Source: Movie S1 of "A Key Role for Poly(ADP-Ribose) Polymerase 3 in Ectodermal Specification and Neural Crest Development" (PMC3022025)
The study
The authors ask what PARP3, a poly(ADP-ribose) polymerase of poorly known function, does during vertebrate development. They map the genes it binds in a human neuroblastoma cell line, and lower its level in zebrafish by injecting morpholino oligonucleotides against parp3 into one-cell embryos, then examine the embryos' form, movement and gene expression.

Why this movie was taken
It is part of the basic description of injected embryos. According to the caption, one embryo that received 4 ng of parp3 morpholino MO1 at the one-cell stage was filmed 48 hours post-fertilization. The first and last frames show a single panel with one whole embryo in transmitted light, with no fluorescent marker, label, clock or scale bar. The file has 582 frames, about 290 of them distinct; frame interval, real duration and scale are not given. The caption mentions no control embryo and no stimulus; whether the embryo was touched or the dish moved is not stated.

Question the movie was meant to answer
Does an embryo injected with the parp3 morpholino move, and if so how and how often?

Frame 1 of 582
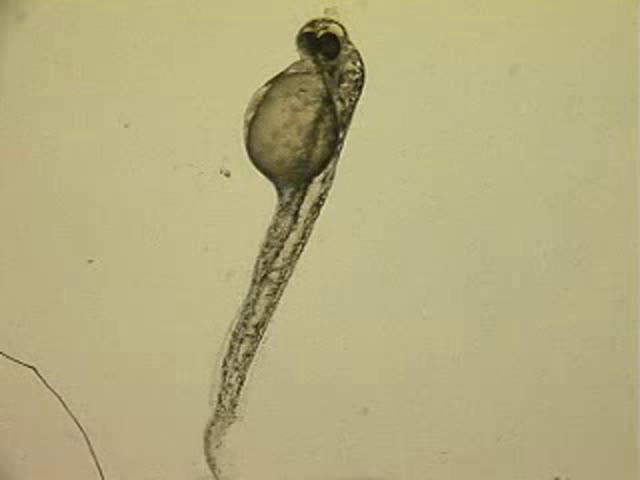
The system is a two-day-old zebrafish embryo and the neuromuscular machinery that bends its body. In zebrafish generally, hindbrain and spinal interneurons drive motor neurons, which release acetylcholine onto the segmented trunk muscle; left and right sides contract in alternation while the notochord resists shortening, so contraction becomes bending. Early spontaneous coiling has largely faded by 48 hours, and a healthy embryo mostly rests, with occasional spontaneous bouts, but escapes and swims briefly when touched.

This embryo received a morpholino meant to lower PARP3 production from the one-cell stage, and the movie probes whether its motor system still produces movement, and in what pattern.

Here the embryo lies on its side, out of its chorion, its trunk nearly straight. The eyes are pigmented, a large yolk remains with its extension along the belly, and the notochord runs as a paler rod through the trunk, so the basic body axis has formed. The tail end curves, and its fin fold looks narrow and is hard to trace. That curve could be a fixed malformation or a bend held at this instant; later frames should tell. One still frame cannot show whether the muscles are active, and without a control embryo, no feature can yet be assigned to PARP3 loss.

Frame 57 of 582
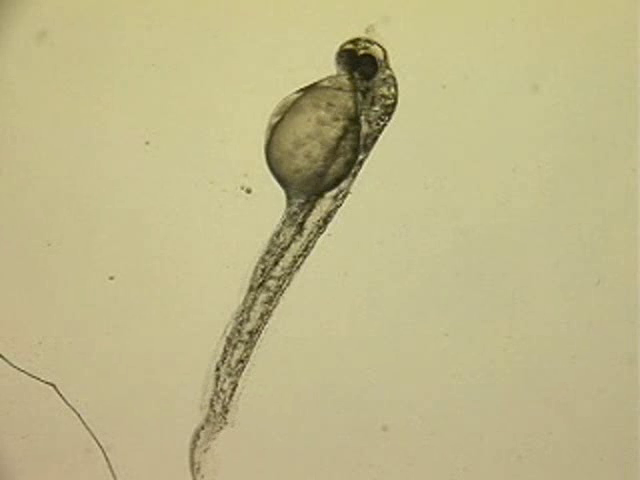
The embryo's trunk muscles are already contracting rhythmically as this stretch opens, then fall silent, then start again at its end. For about the first 12 frames the rear trunk flips between a bend toward the yolk side and a bend toward the back side, reversing every frame or two. Spinal motor neurons are therefore probably firing in alternation, and the fish is making a brief bout of weak tail beats. The bout turns the body about 5 degrees, head one way and tail the other.

The trunk then holds one nearly straight shape for about 40 frames, a rest that is normal at this age. From about frame 54 the rear trunk again bends one way, then the other. The dish debris lies still as this second bout begins, so dish motion did not set it off.

Water flow would push a body one way and could not easily reverse its bend within a frame. Because the embryo lies obliquely, left-right strokes would appear as these swings in outline; which flank contracts cannot be read.

The tail end stays hooked through rest, which favours a fixed malformation over a held contraction.

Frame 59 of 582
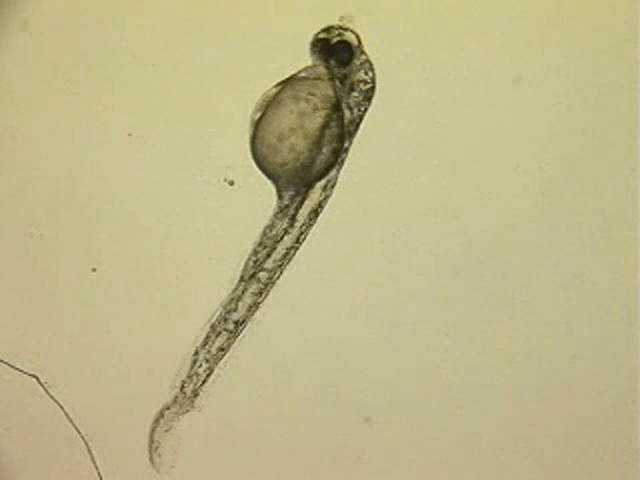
The trunk muscles are beating, and these two frames catch a stroke in each direction. The rear trunk starts bent slightly toward the back side and keeps that bend for a frame; one frame later it has swung toward the yolk side, with the head also shifted that way and the trunk just behind the yolk moved the other way. The body therefore bends actively, first one way and then the other, and does not turn as a rigid rod.

Motor neurons on the two flanks have probably fired in turn; because the embryo lies obliquely, a sideways bend would appear partly as this swing. The reversal happens within a single frame interval, so the beat is close to, or faster than, what the camera can sample.

The dish jumps at the same moment and may add drag, but the beating had begun while the dish was still. Spontaneous firing cannot be told from a response to something unseen. The tail end travels with the trunk still hooked, strengthening the case for fixed curvature.

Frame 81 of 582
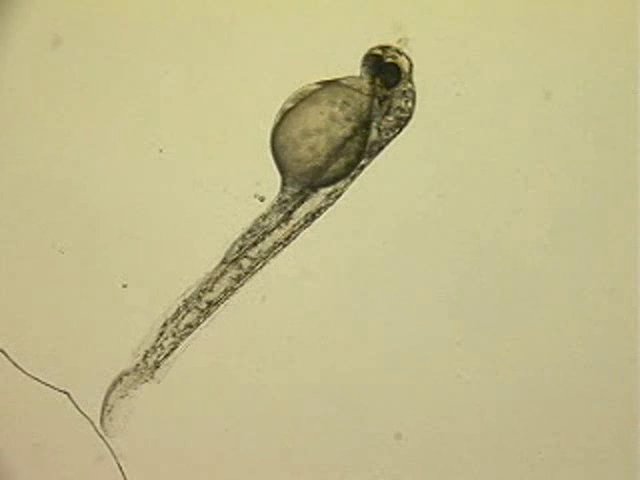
The trunk muscles keep up a bout of rapid, weak, two-way strokes, and the embryo turns as it beats. The rear trunk bends toward the yolk side and then toward the back side, switching every one to three frames, until the beating stops at about frame 80. Reversal this regular is what alternating contraction of the two flanks would give, and neither a steady current nor a sliding dish easily explains it. In zebrafish generally, long but infrequent episodes of small tail bends, called burst swimming, appear at 2–3 days (PMC7029186), and this looks like a weak form of that.

The strokes give little forward travel. The yolk stays almost in place while the whole body rotates about 15–20 degrees, tail toward the yolk side and head the opposite way. The strokes toward the yolk side depart further from the resting shape than those toward the back, so unequal strokes, or the hooked tail acting as a bent paddle, may steer the turn; this is a guess.

The real beat may be faster than the frames show, so the number of strokes cannot be counted. The tail end stays hooked, again favouring a fixed curve.

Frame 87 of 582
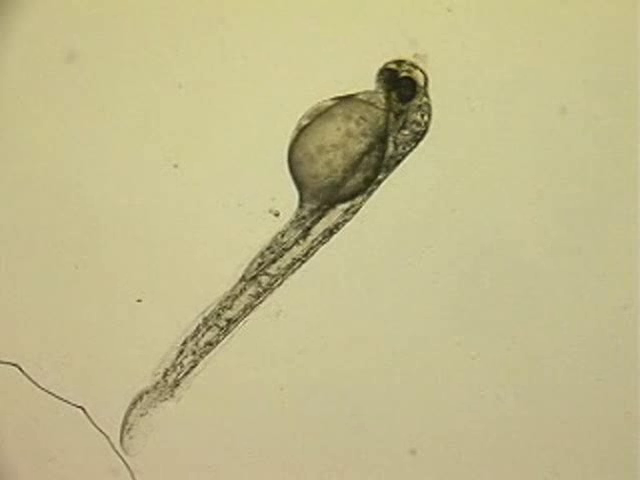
The embryo's trunk muscles drive no visible bend here, and the bout of strokes and its long turn have stopped. The embryo travels almost entirely with the dish debris and scratch, mostly in the first half of the interval. What remains is a slight drift of the rear trunk and tail toward the back side, turning the body by about a degree at most. This is opposite to the earlier turn, but it is too small and slow to be another stroke. Muscle relaxing after the last beat, settling or slack water could explain it.

The dish shift brings no visible twitch, so this mild disturbance did not trigger an escape. That does not show a loss of touch response, because so gentle a shift may not excite the sensory neurons. The shift also barely swings the embryo relative to the dish, which supports muscle, not dish motion, as the driver of the earlier turn.

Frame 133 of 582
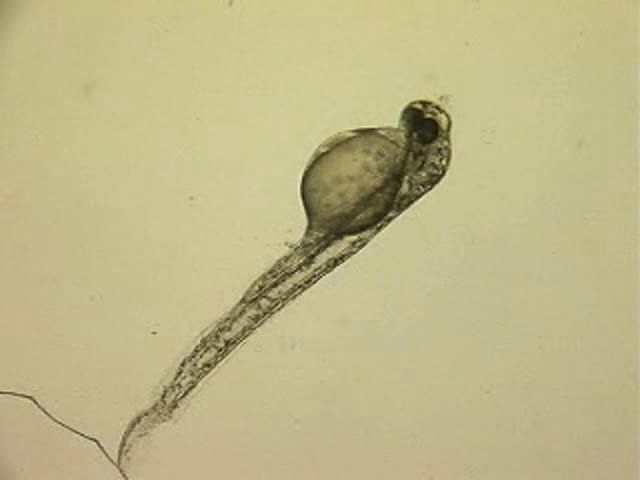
The trunk muscles rest for most of this interval, then begin a third bout of strokes at about frame 127. The embryo first rides with the dish, keeping one nearly straight trunk shape through more than 40 frames. Then the trunk bends toward the yolk side for a frame and at once toward the back side, where it mostly remains, leaving the gentle curve hollow on the back side that is seen at the end. Head and rear trunk swing together in each bend.

A bend in one direction followed within a frame by the opposite bend is best explained by motor neurons firing alternately to the two flanks. The dish moves near this moment too, but larger shifts earlier in the interval caused no bend, so drag alone is a poor explanation. Whether the dish movement provoked the bout, or the firing was spontaneous, cannot be told.

The tail hook opens slightly as the trunk bends, so it is probably a lasting curve that active bending or body roll can briefly unfold.

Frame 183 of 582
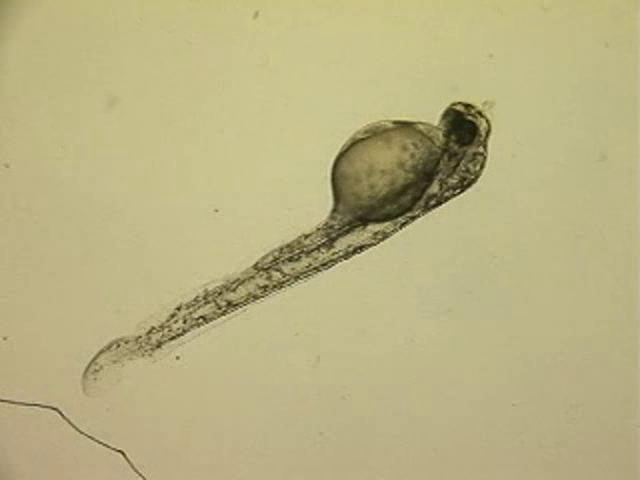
The trunk muscles carry on the third bout, beating weakly to both sides, and the embryo makes a second long turn as they do. The trunk alternates between a bow toward the yolk side, with head and tail closing on the belly, and a flatter shape hollow on the back side, switching every one to three frames until about frame 170. The last yolk-side bend then eases over several frames back to the resting shape, as relaxing muscle would. The body rotates about 12–15 degrees, tail toward the yolk side and head the opposite way, with almost no forward travel.

A current could turn the embryo but would not keep reversing its bend, so rhythmic motor drive is the better explanation. The turn again goes one way although the strokes go both ways, so the strokes are probably unequal or the curved tail steers them.

The two eyes, offset before, now overlap almost completely, so the embryo has probably also rolled slightly. The tail hook and broader fin are plain again once the beating ends, making a lasting tail curvature more likely.

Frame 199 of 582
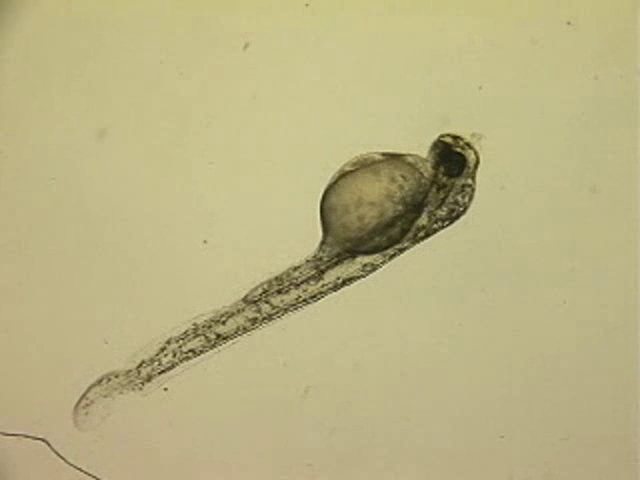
The trunk muscles are at rest: the embryo holds its posture and the turn made during the last bout has ended without a rebound. Head, yolk and tail all shift with the dish debris and scratch, by nearly the same amount, so the embryo is being carried and not swimming. The rear trunk stays straight and the tail hook keeps its shape, again favouring a lasting curvature. The near-complete overlap of the eyes also persists, so any roll during the turn has not been undone.

The dish changes direction and moves a good distance here, yet the embryo neither swings nor beats. That supports muscle contraction, not dish motion, as the cause of the two long turns. As before, such carriage may be too gentle to excite the touch-sensing neurons, and this quiet spell is normal at two days, so it shows no motor defect.

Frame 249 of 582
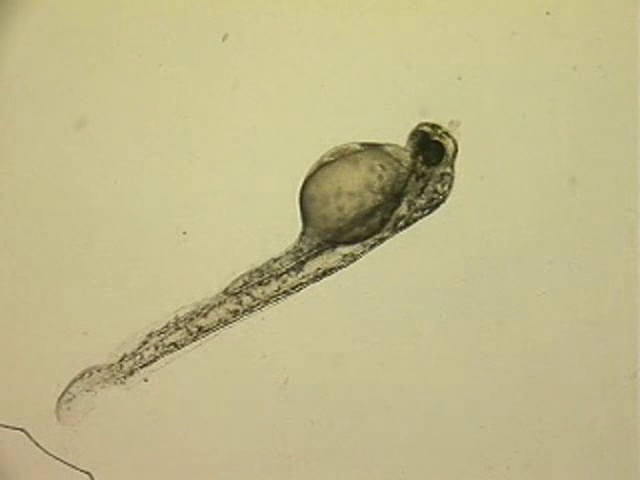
The trunk muscles stay at rest, so the quiet spell after the second long turn continues, but the heart is at work. In the cleft between the yolk and the eye a patch brightens and darkens steadily, about once every 19 frames, while the trunk shows no coil, twitch or stroke. This is where the heart lies at this age, so the embryo has a regular heartbeat. Healthy two-day hearts beat about 137 times a minute near 27 °C (PMC13262856); if this one is similar, 19 frames last about half a second, but its rate is not independently known.

The embryo is again carried with the dish debris. The only net change relative to the dish is a turn of about a degree, tail toward the back side, without bending, probably settling or residual flow. Such stillness is normal at two days and cannot by itself show paralysis.

The tail hook and near-straight trunk persist without trunk muscle activity, again favouring a lasting shape.

A clear space also persists between the yolk and its outer membrane near the head, continuous with the heart region. It could be an enlarged fluid space around the heart, as in the oedema common in ailing embryos, but without a control this stays a guess.

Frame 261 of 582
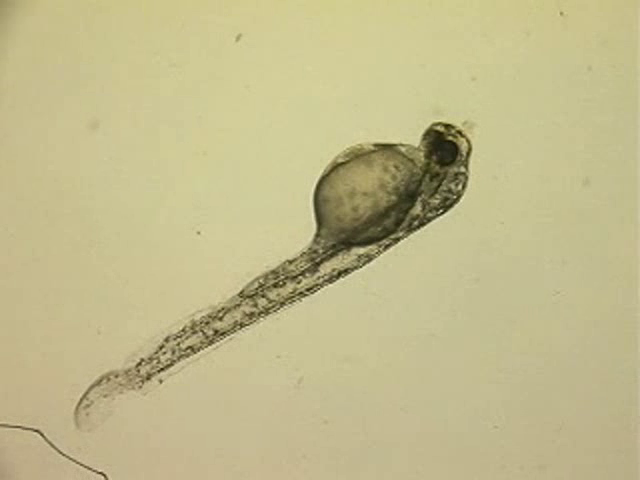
The trunk muscles still drive no recognisable stroke, and the embryo rides almost entirely with the dish. Relative to the debris, the head and yolk barely move, while the rear trunk and tail creep toward the back side and close some of the gap to the speck beside them. This turns the body by about a degree, with no sharp onset and no clear change in trunk curvature.

The drift continues the slow back-side movement of the quiet spell, and a motor-neuron burst would more likely produce a sudden bend. Residual flow, or slight slipping of the tail around the heavier yolk and head as the dish moves, is therefore more probable than contraction. A weak sustained muscle pull cannot be excluded.

The tail hook travels unchanged, and the clear space beside the yolk persists. Another dish shift without a twitch adds little about touch response, since the stimulus is so gentle.

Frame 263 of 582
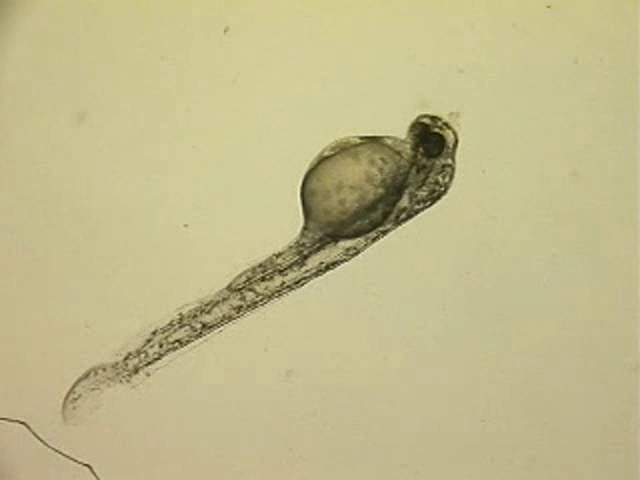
The trunk muscles show no detectable contraction over these two frames, and the embryo stays at rest while it is carried with the dish. Head, yolk, trunk and hooked tail all shift by nearly the same amount and in the same direction as the surrounding debris and scratch. The trunk gains no bend and the tail does not lag, so neither a motor-neuron burst nor appreciable drag on the tail is evident.

The slow creep of the tail toward the back side is too small to detect over so short a stretch, so it cannot be said to have stopped. The dish again moves quickly without swinging or bending the embryo, which fits the view that the two long turns came from the trunk's own strokes. It says little about touch response.

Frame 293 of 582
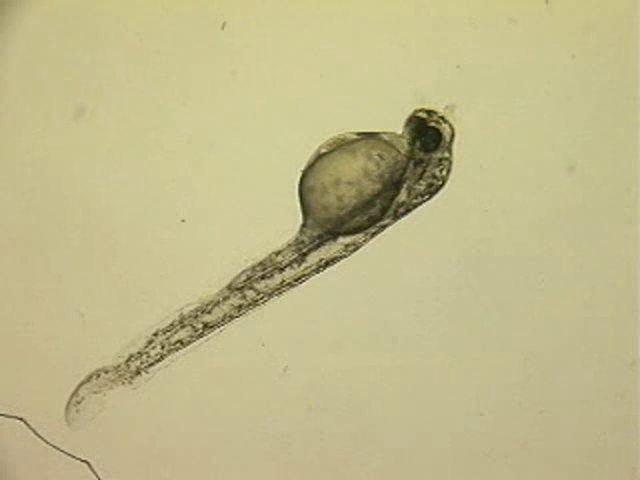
The rear trunk and tail swing slightly toward the back side, but the trunk muscles still produce no clear coil, twitch or alternating stroke. Relative to the dish debris, the head and yolk barely move while the hooked tail shifts and turns the body axis by about 1–2 degrees. Most of the change comes early, as the dish reverses direction; afterwards the embryo largely rides with the dish and holds its new angle.

This resumes the direction of the earlier back-side creep but looks more like a small step, so that creep may not have been wholly smooth. A weak one-sided contraction could nudge the tail, but with no distinct bend and the dish reversing, tail drag around the heavier yolk and head is more probable. The lack of a rebound does not separate the two, because a relaxed embryo could simply rest where it was left. The tail hook persists, as expected of a lasting curvature.

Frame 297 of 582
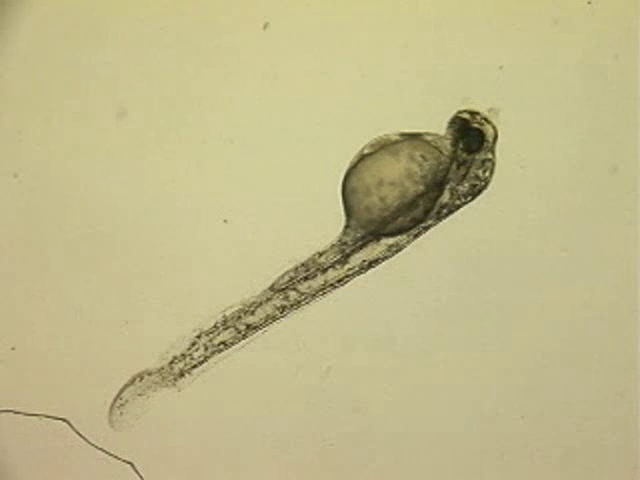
The trunk muscles show no detectable contraction here, and the embryo rests while the dish carries it. Head, yolk, trunk and hooked tail travel headward by almost the same amount as the debris and scratch, fast at first and then slowing. The body axis keeps its angle to the dish and the rear trunk stays straight, so the small back-side swing of the tail just before neither continues nor rebounds.

This quick shift leaves no lasting swing of the tail, so dish motion does not turn the embryo every time. The direction of motion may matter: water meeting the body partly lengthwise should push the tail sideways less than water meeting it broadside. Drag therefore remains a reasonable cause of the earlier step, and a weak one-sided contraction is still possible. So short a quiet stretch says nothing new about the embryo's ability to move or sense touch.

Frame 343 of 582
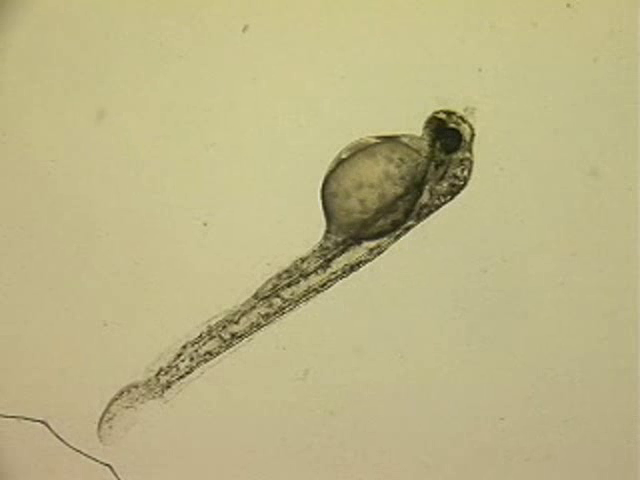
The embryo pivots slightly again and later gives one faint flick, but its trunk muscles produce no bout of strokes. Relative to the dish debris, the yolk stays almost in place while the rear trunk and hooked tail swing toward the back side and the head shifts slightly the opposite way, turning the body by about 2–3 degrees. Most of the turn comes early, while the dish is moving; the trunk stays straight, so the body turns almost rigidly about the heavy yolk. This is the second small swing in this direction to accompany a dish movement, which makes water drag on the light tail more likely than contraction.

At about frame 334, while the dish is still, head and tail both shift toward the yolk side and return within two or three frames. Because both ends close together and nothing else moves, a single weak muscle twitch is probable. It is far smaller than the strokes of the earlier bouts and does not start one.

Otherwise the muscles rest, which is normal at this age and does not by itself indicate a motor defect.

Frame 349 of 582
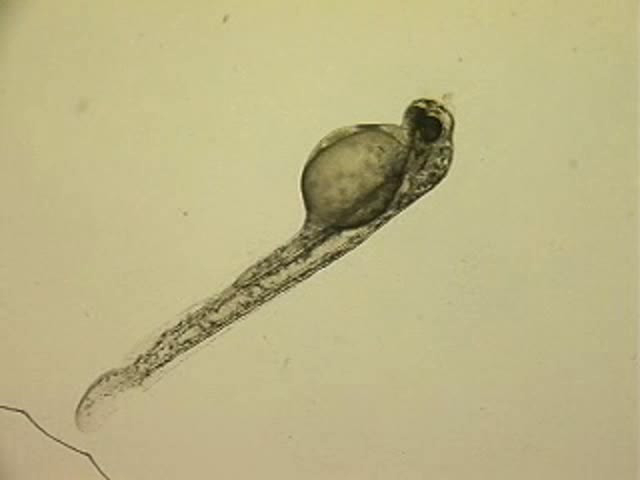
The trunk muscles show no detectable contraction, and the embryo rests while the dish carries it. Head, yolk, straight trunk and hooked tail all move with the debris and scratch to within a small error, quickly in the first half and then slowing. The body axis keeps its angle, so the last small pivot neither continues nor rebounds.

The dish now moves mostly toward the embryo's yolk side, so the long trunk meets the water nearly broadside. If drag on the tail were strong, the tail should lag toward the back side, but no such lag is clear. This weakens my earlier suggestion that broadside motion readily swings the tail. Abrupt reversals or separate water flow may matter more, and this shift may simply have been too slow. Weak contraction therefore stays possible for the earlier pivots, without direct support. So short a rest is normal at this age and says nothing new about motor ability.

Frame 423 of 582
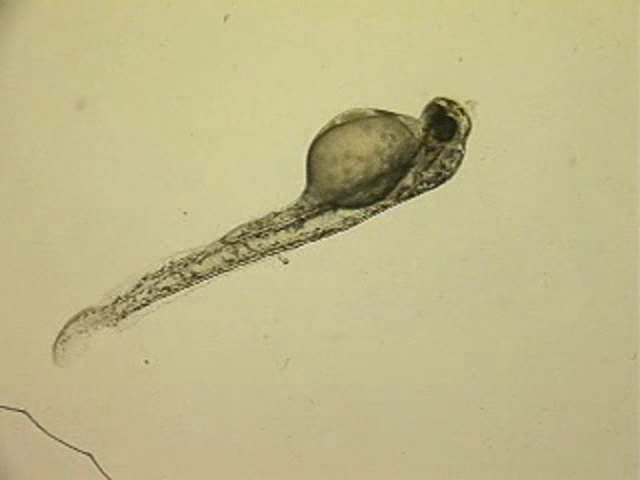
The embryo's trunk muscles break the long rest with a fourth bout of rapid two-way strokes, and this one is the clearest evidence of active movement. The trunk is motionless until about frame 393. It then alternates between a bow toward the yolk side, with head and tail closing on the belly, and the opposite bend, with the tail thrown toward the back side and the mid-trunk toward the yolk side. At least eight bends in each direction follow, and the bout is still running at the end. The axis has turned roughly 10 degrees, tail toward the yolk side.

The dish is completely still throughout, so neither dish motion nor the drag it causes can explain this, and nothing visible touches the embryo. The bout is therefore probably spontaneous: spinal motor neurons fire rhythmically, most likely alternating left and right, and an oblique view shows the side bends as yolk-side and back-side swings.

The tail hook opens each time the trunk bows toward the yolk side and returns between strokes, so it is a resting shape that bending can unfold. The strokes are shallow and move the yolk little, so the embryo pivots and hardly swims forward.

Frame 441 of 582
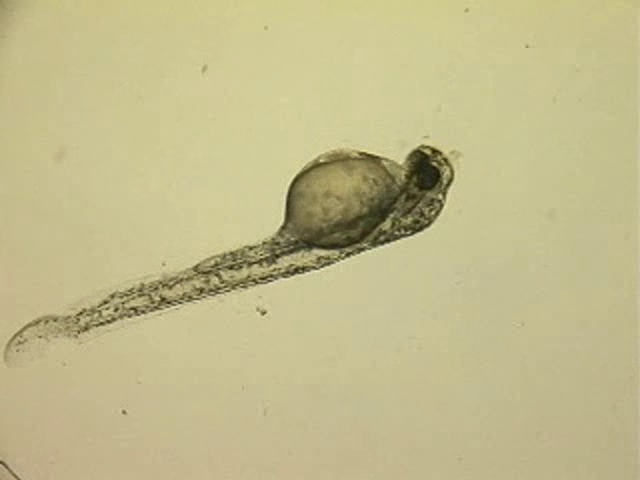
The trunk muscles finish the fourth bout with a few more two-way strokes and then fall silent at about frame 432. The trunk bows toward the yolk side and reverses to the back side several more times, with the tail hook opening in the yolk-side bends, and the axis turns about 6–8 degrees further in the same direction. The trunk then holds its straight resting shape to the end.

The strokes and the turn stop together while the dish is still, so the turn needs the beating and is neither coasting nor a current. When the dish does move, a few frames later, the embryo simply rides with it and does not bend, which shows how different passive carriage looks.

The tail hook is plain again at rest, so its opening was temporary and a lasting curvature still fits best. All three long turns have gone the same way although the strokes go both ways. That suggests unequal strokes, or steering by the hooked tail, and not a one-sided drive.

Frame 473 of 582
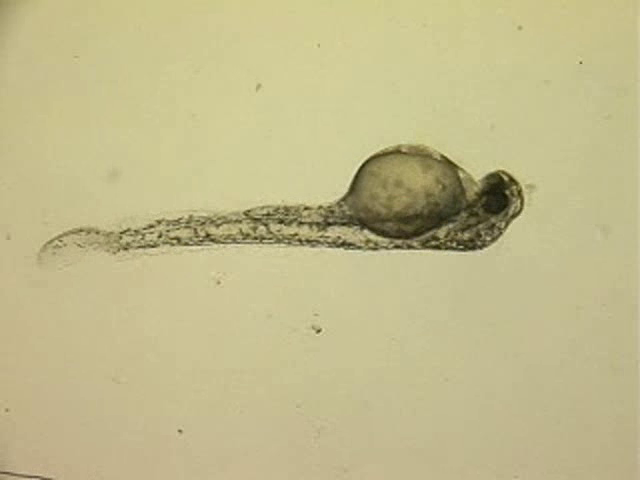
The trunk muscles begin a fifth bout of strokes after a pause shorter than one heartbeat cycle. From about frame 448 the trunk bows toward the yolk side, with head and tail closing on the belly, and then flattens or bends the opposite way, and it repeats this roughly eight times by the end. Some yolk-side bends are the deepest of the movie, followed by frames in which the rear trunk is hollow on the back side. The axis turns about 15 degrees, in the same direction as the earlier long turns.

The dish moves during part of this stretch, but many strokes come while it moves very little, and their reversals match the fourth bout, when the dish was still. Repeated motor-neuron bursts therefore remain the best explanation, probably alternating between flanks. The embryo keeps working nerve-muscle drive and can repeat a bout almost at once.

The tail hook opens in the yolk-side bends and returns between them. The strokes change direction every one to three frames, so faster beats between frames could be missed. Whether the bout is spontaneous or provoked is unknown.

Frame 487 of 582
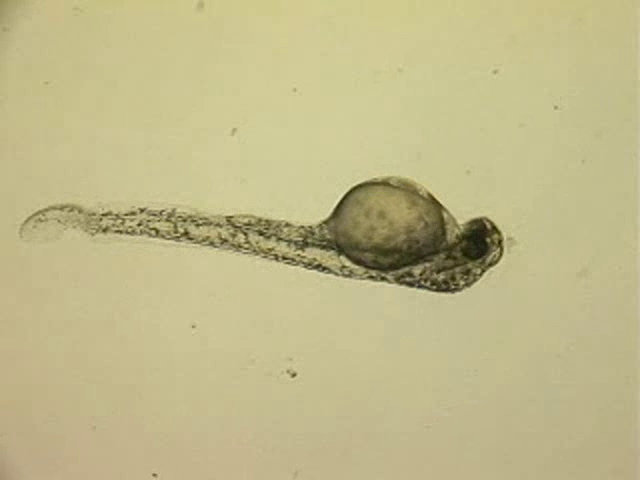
The trunk muscles continue the fifth bout without a pause and then stop at about frame 487. Roughly six more bows toward the yolk side alternate, nearly frame by frame, with flatter shapes hollow on the back side. In each bow the head and tail rise toward the belly while the trunk near the yolk moves the other way. The axis turns roughly 10 degrees further in the usual direction.

Head and tail closing together favour muscle shortening over a current that sweeps only the light tail, and the trunk overshoots its resting shape between bows, so this is two-way beating and not a one-sided twitch. The dish moves in the later part, so drag may add to some strokes.

The eyes overlap in near-true side view, so a purely left-right bend should be hard to see. What is visible is therefore probably an oblique share of left-right strokes, perhaps with some body roll at each beat; true dorsal and ventral bending cannot be excluded. The real depth of the strokes may be larger than it looks.

